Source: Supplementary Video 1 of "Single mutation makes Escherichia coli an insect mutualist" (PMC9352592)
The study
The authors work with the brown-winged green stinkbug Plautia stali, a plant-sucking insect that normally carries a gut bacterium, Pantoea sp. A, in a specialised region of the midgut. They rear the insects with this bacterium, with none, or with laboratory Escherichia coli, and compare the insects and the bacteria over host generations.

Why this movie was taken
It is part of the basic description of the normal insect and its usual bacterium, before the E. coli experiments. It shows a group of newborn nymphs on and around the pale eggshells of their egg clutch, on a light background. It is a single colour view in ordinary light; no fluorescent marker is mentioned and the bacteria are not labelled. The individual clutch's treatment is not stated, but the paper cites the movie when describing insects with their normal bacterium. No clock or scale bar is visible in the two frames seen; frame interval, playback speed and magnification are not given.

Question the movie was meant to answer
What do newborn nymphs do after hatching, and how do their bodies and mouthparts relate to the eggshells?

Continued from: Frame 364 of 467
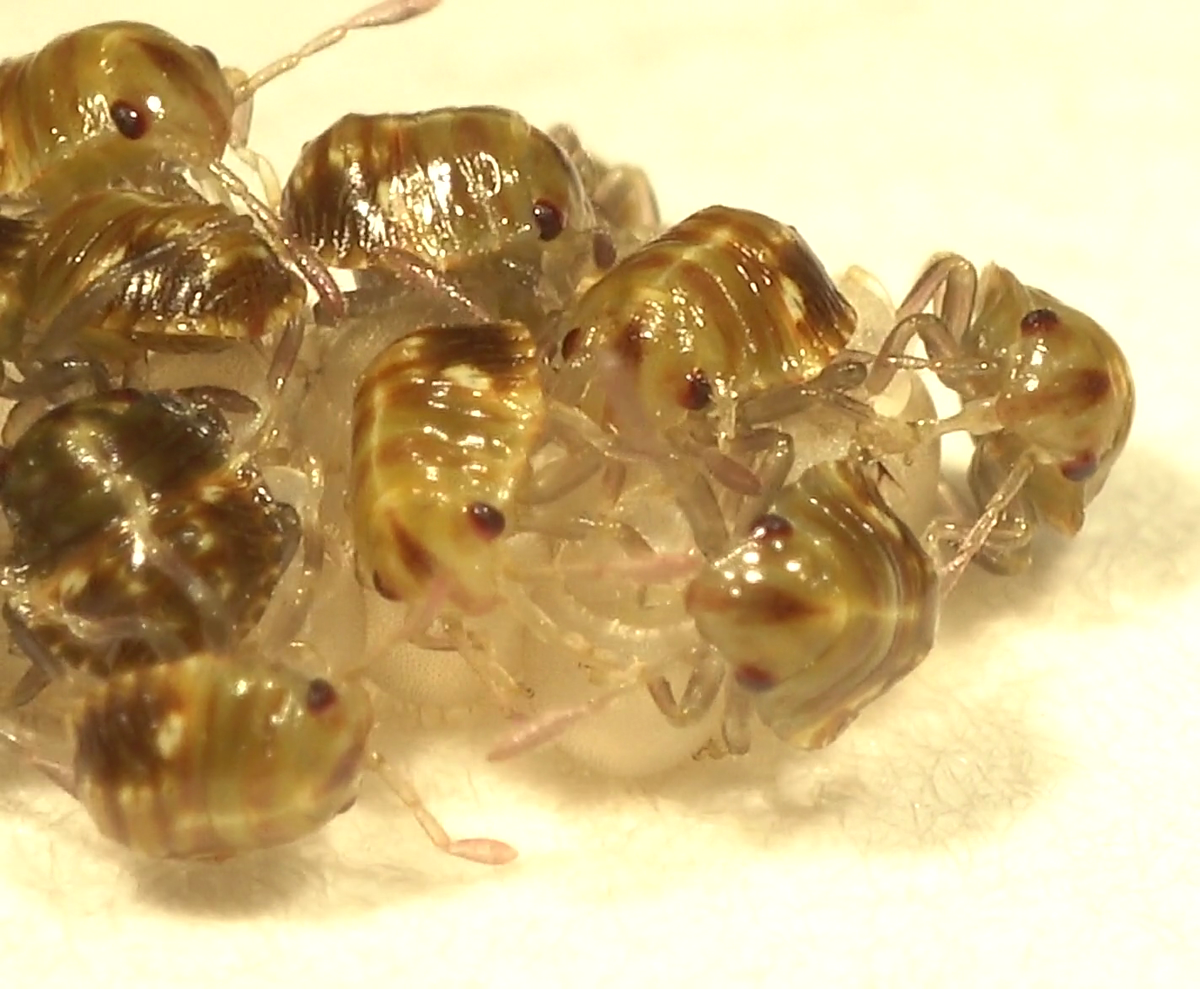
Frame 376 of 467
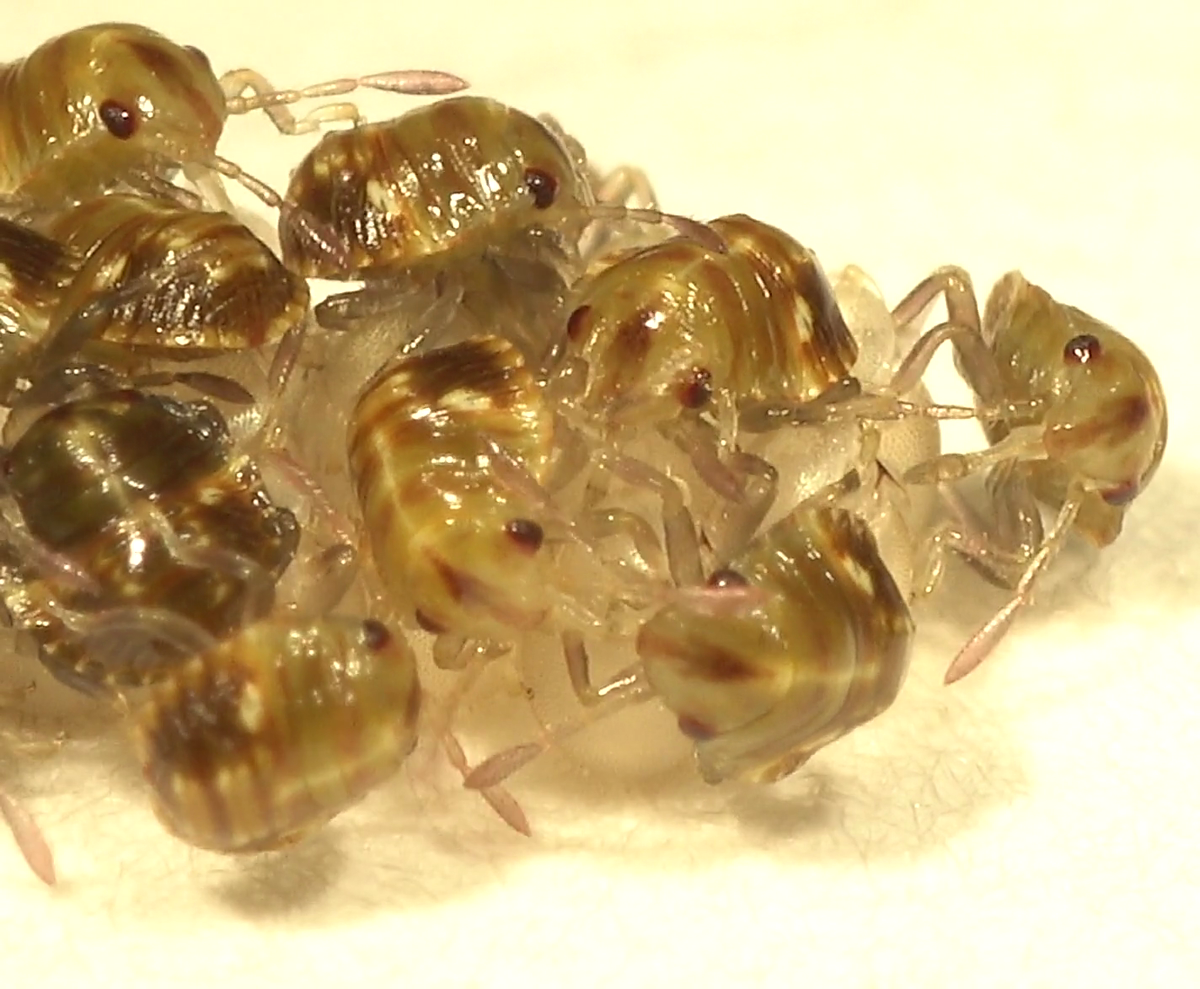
The outermost nymph pulls its labium back out of the clutch, which shows for the first time that it was not firmly anchored. As the head draws outward, the rod comes with it: the joints appear one after another, then the dark, tapered end slides into view across the patterned shell wall and ends resting over it. A labium held by deeply inserted stylets should have stayed put as the head moved, so the nymph is leaving one spot, perhaps to test another. An antenna swings down outside meanwhile.

The front nymph walks farther into the clutch, then nearly halts and lets its antennae do the exploring, so its walk was indeed local searching. It moves quickly at first, its head coming in beside the central nymph. An antennal tip, probably its own, lifts from the central nymph's face and then lies along that sibling's flank.

The others keep renewing contact. The lower outer nymph edges inward under the central nymph's antenna, which reaches its head near the eye, and it does not recoil. The central nymph's labium is lost from view as its head comes forward over the front shell. Behind it, the sibling extends an antenna over the back of the nymph above the opened shell and tilts late on. Such tolerated touch probably helps maintain the aggregation. *Pantoea* uptake remains unproven.

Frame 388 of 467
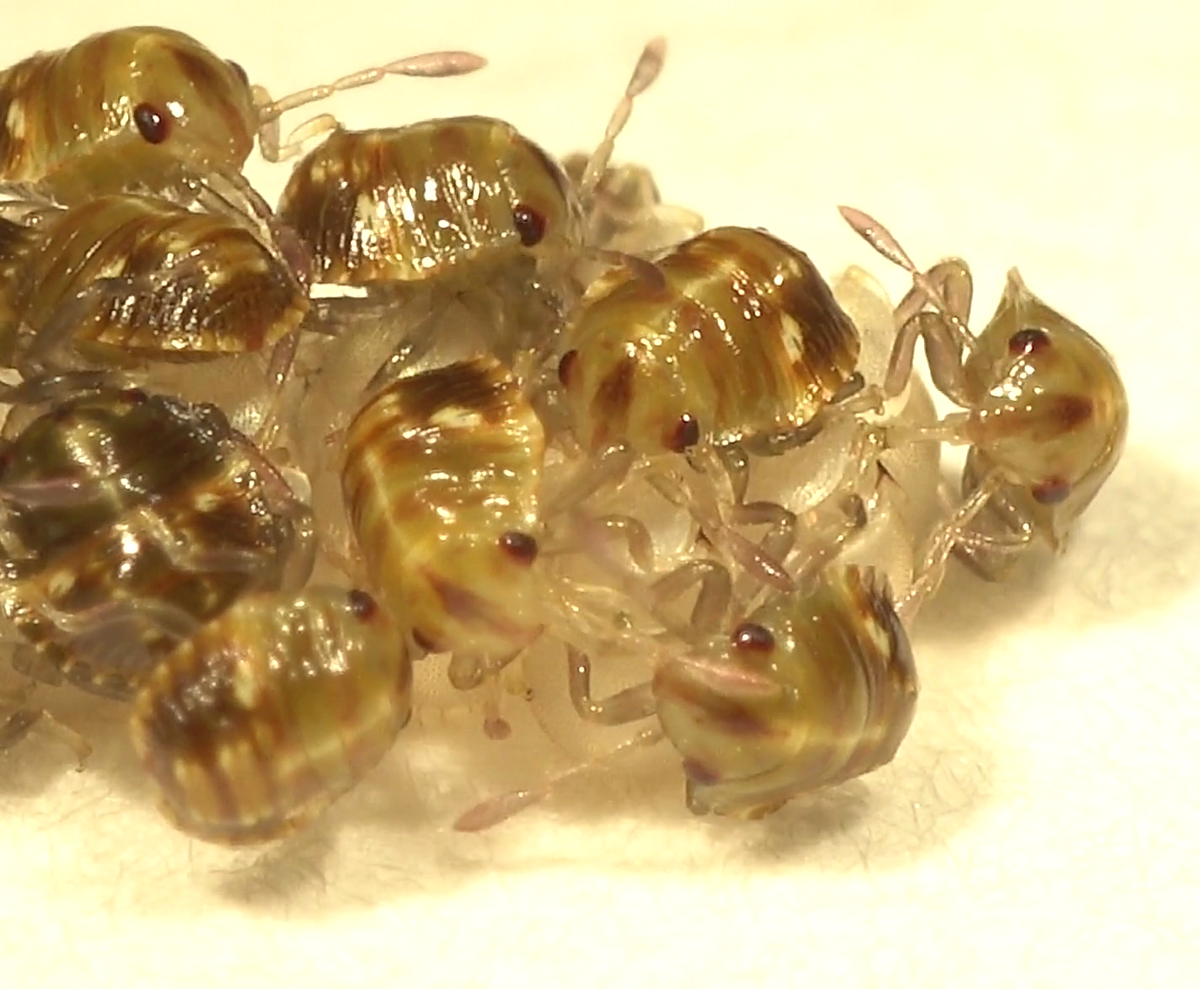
The outermost nymph shifts its mouthparts from spot to spot on the clutch instead of withdrawing them. It first dips the end of its jointed labium toward the gap between two shells, where the tip is lost, then swings the whole rod up across the patterned shell wall. Late on, as the head moves inward, the end travels with it to a shell edge beside a sibling's hind leg and is hidden again. A tip that travels with the head is not anchored by deeply inserted stylets; surface dabbing or a search for a new site fits better. In another stinkbug species, the labial tip taps or slides over a surface during the search, and the labium bends like an elbow only as the stylets go in (PMC7469201); no such bend is clear here.

Its antennae act independently: one lifts off its neighbour's hind body and points outward, while the other swings inward to the lower outer nymph's hind body, which shifts only slightly.

Behind the central nymph, the sibling also raises an antenna into the air, perhaps sampling odours. Labium-to-shell contact is now very likely, but *Pantoea* uptake is still unseen.

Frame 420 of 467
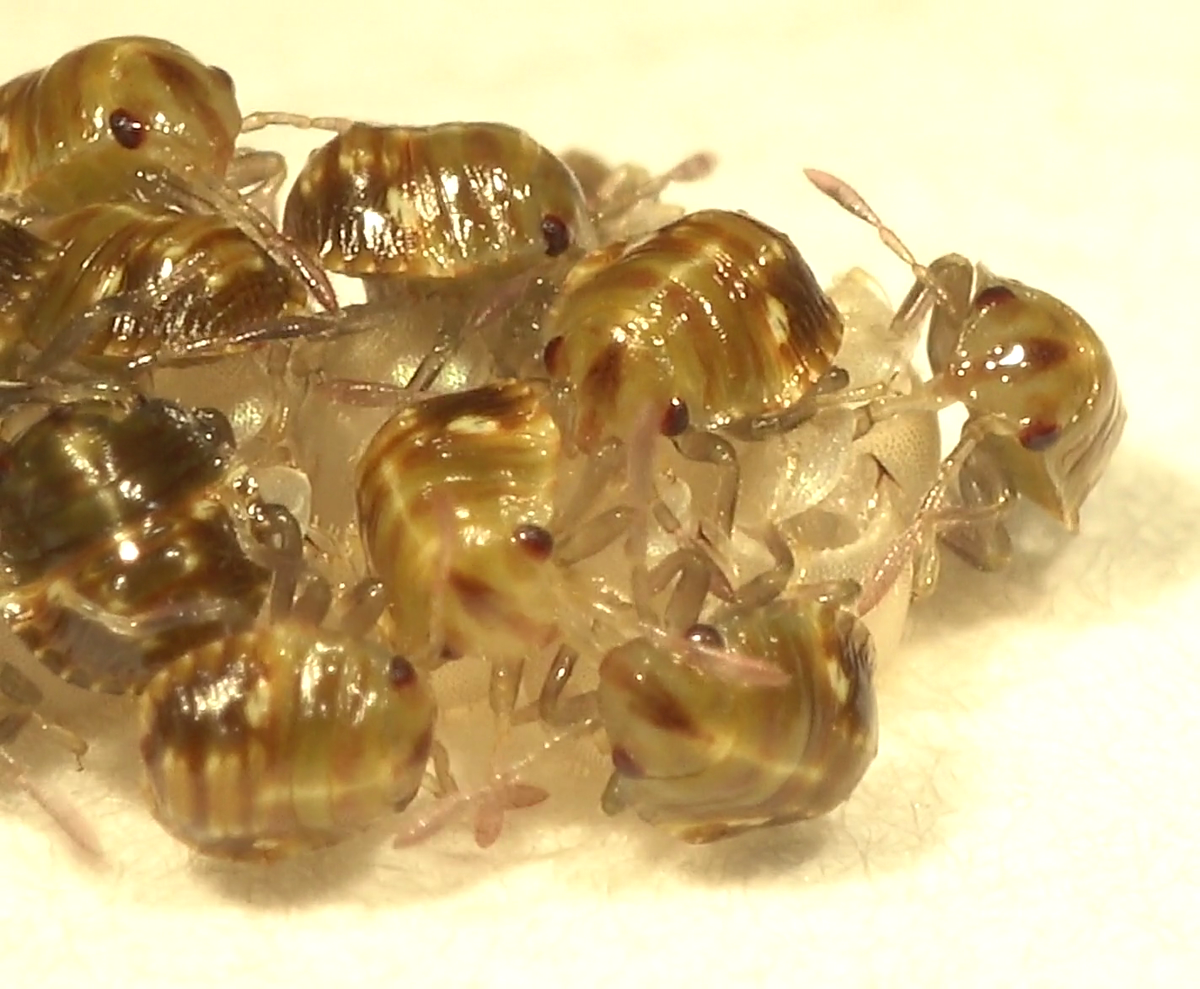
The nymphs are surveying one another by touch more intensely while the outermost keeps its presumed labium on the clutch. Behind the central nymph, the sibling's antennae bob repeatedly: one rises and dips in the air while a dark tip, apparently the other, touches the shoulder of the nymph above the opened shell, leaves, returns, then swings up and away. This repeated tapping probably refreshes short-range chemical and touch cues. Another pink tip, perhaps the lower outer nymph's, sweeps up to the face of the nymph above the opened shell; a further one crosses the central nymph's eye late on. Neither nymph leaves.

The front nymph swivels outward, uncovering legs still stretched back to the clutch, so it pivots on its footholds rather than departing. The lower outer nymph edges inward.

The outermost nymph also moves inward and twists its body, yet its midline rod still reaches the shell edge beside its sibling's hind leg. This fits renewed probing at the new site, but the tip is obscured, so stylet entry and *Pantoea* uptake remain unproven.

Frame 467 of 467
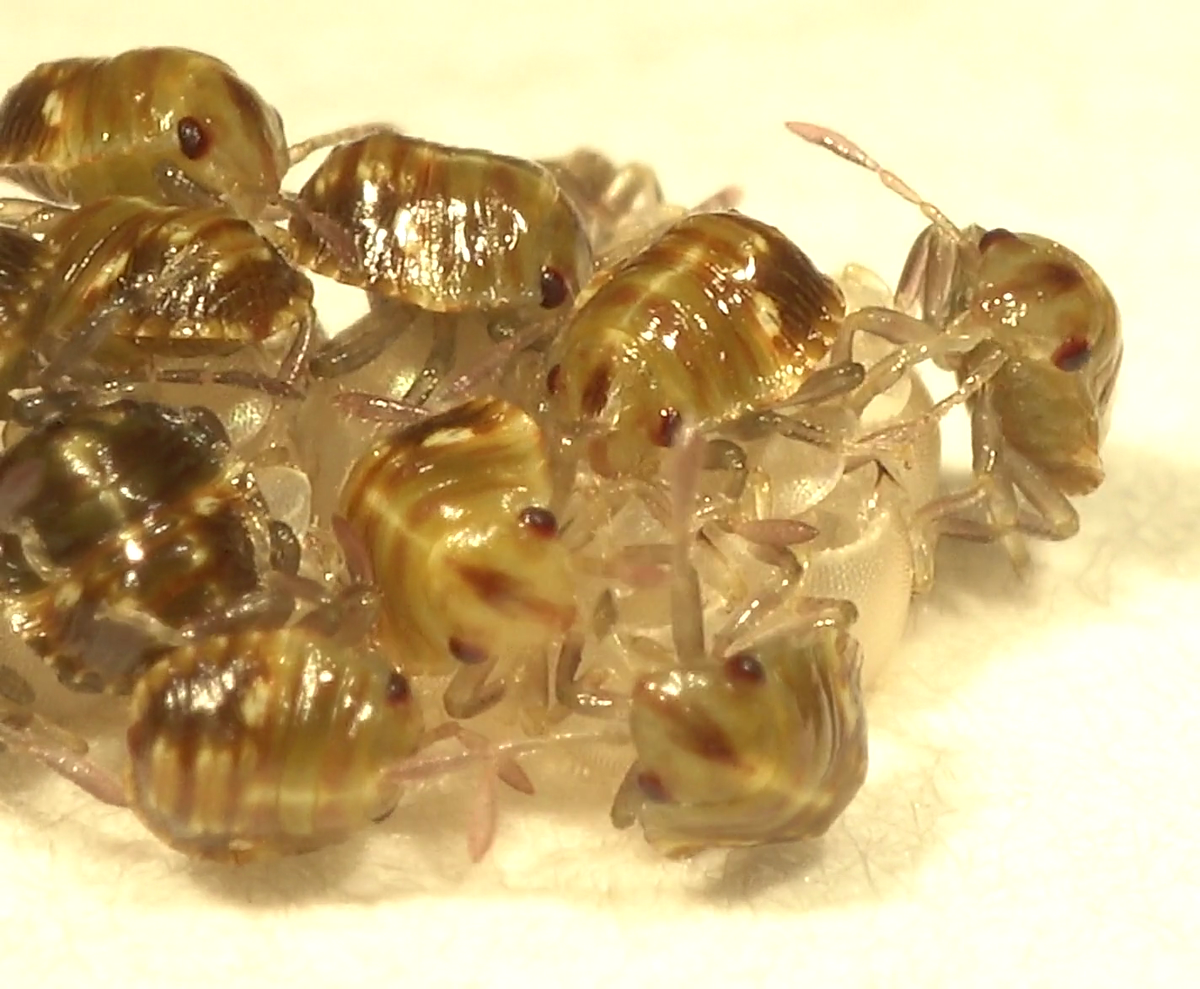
The clutch ends the movie still occupied: the nymphs explore and jostle, but none visibly leaves. The outermost nymph moves its labium again. As its head swings outward midway, the rod comes free of its neighbours and straightens, and its tapered tip is seen directly, coming down on the translucent edge of an inner shell. The nymph then moves in and the labium reaches past that edge beneath its neighbour, where the hind leg hides the tip. Contact followed by a change of site within a few frames fits dabbing or exploratory probing better than one long insertion. Late on its head and body twist, exposing more legs, yet the pale rod still spans the gap. Its raised antenna dips over the neighbour's hind body and lifts again, while the other swings outward, returns and ends stretched across the shell.

The rear neighbour lifts an antenna into the air, then steps inward and lowers it onto the sibling behind the central nymph, which tilts and shows its legs. The lower outer nymph finally raises an antenna toward the face of the nymph above the opened shell, which stays put.

Overall, the movie supports prolonged aggregation and labium-to-shell contact by several nymphs, positioning them to acquire *Pantoea*. It does not show stylet entry, ingestion or gut colonisation.

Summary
Newborn *Plautia stali* stay on their clutch, where the mother normally smears *Pantoea*. In earlier work, nymphs suck this excrement for about 30 minutes after hatching; the bacteria reach a midgut that is still a simple tube, and crypts form over the first two instars (PMC6544922). The interval is not given, so times are frame numbers.

Hatching is already over for the visible animals at frame 1. They grip empty shells and siblings and sweep their antennae over both. Four nymphs show a labium. The central one dips it behind the rim of an opened shell (about 30–41), moves it to the outer wall (42–74), puts its dark end out over shells repeatedly (to 273), and holds it across to the front shell (about 302–364). The lower outer nymph probably holds its labium on the front shell's flank (about 107–190) and then its lip (about 200–287). The outermost nymph points its labium into the clutch throughout (1–467), with its tip clear at 371–376 and 434–440. The sibling behind the central nymph lowers one at 239–261.

Siblings touch repeatedly, most mutually near frame 287, without fleeing. Retreats are brief, the front nymph walks along and into the clutch (350–376), and no visible nymph disperses by frame 467.

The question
The movie answers most of this. The visible newborns remain on and around their eggshells, repositioning locally and sampling shells, substrate and siblings with their antennae (1–467). Their bodies straddle or lean over shells with heads low.

Mouthparts are directed at the shells. Contact is clearest for the central nymph on an outer wall (46–74) and the outermost nymph on a shell edge (440); it is very probable for the lower outer nymph and likely for the sibling behind. The labia change sites, reaching rims, outer walls, and gaps between shells. Stylet insertion, swallowing, bacteria and gut colonisation are not shown, so symbiont acquisition is inferred from other work.

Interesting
Labial tips often move with the head or change site within a few frames (central nymph 41–74; outermost 364–388 and 434–444). In another stinkbug, the tip taps or slides during exploration, and the labium bends like an elbow as the stylets enter (PMC7469201). These nymphs may therefore take up surface secretion by dabbing. Confidence is moderate for the movement, low for uptake. High-magnification side views with dye on the shells, plus gut imaging, would test this.

Several labia go to shell lips and the gaps between shells. Maternal secretion might collect there, or these may simply be the reachable edges in a crowd. Confidence is low. Mapping the secretion and symbiont on unhatched clutches, then scoring where labial tips land on normal and washed shells, would separate the two.

Siblings tolerate frequent antennal contact and stay, even while their labia are extended. Touch and contact chemicals may hold the group together long enough for uptake. The tolerance is clear, but its function is a guess. Removing antennae, or isolating siblings on washed or unwashed shells, then measuring dispersal and infection, would test it.

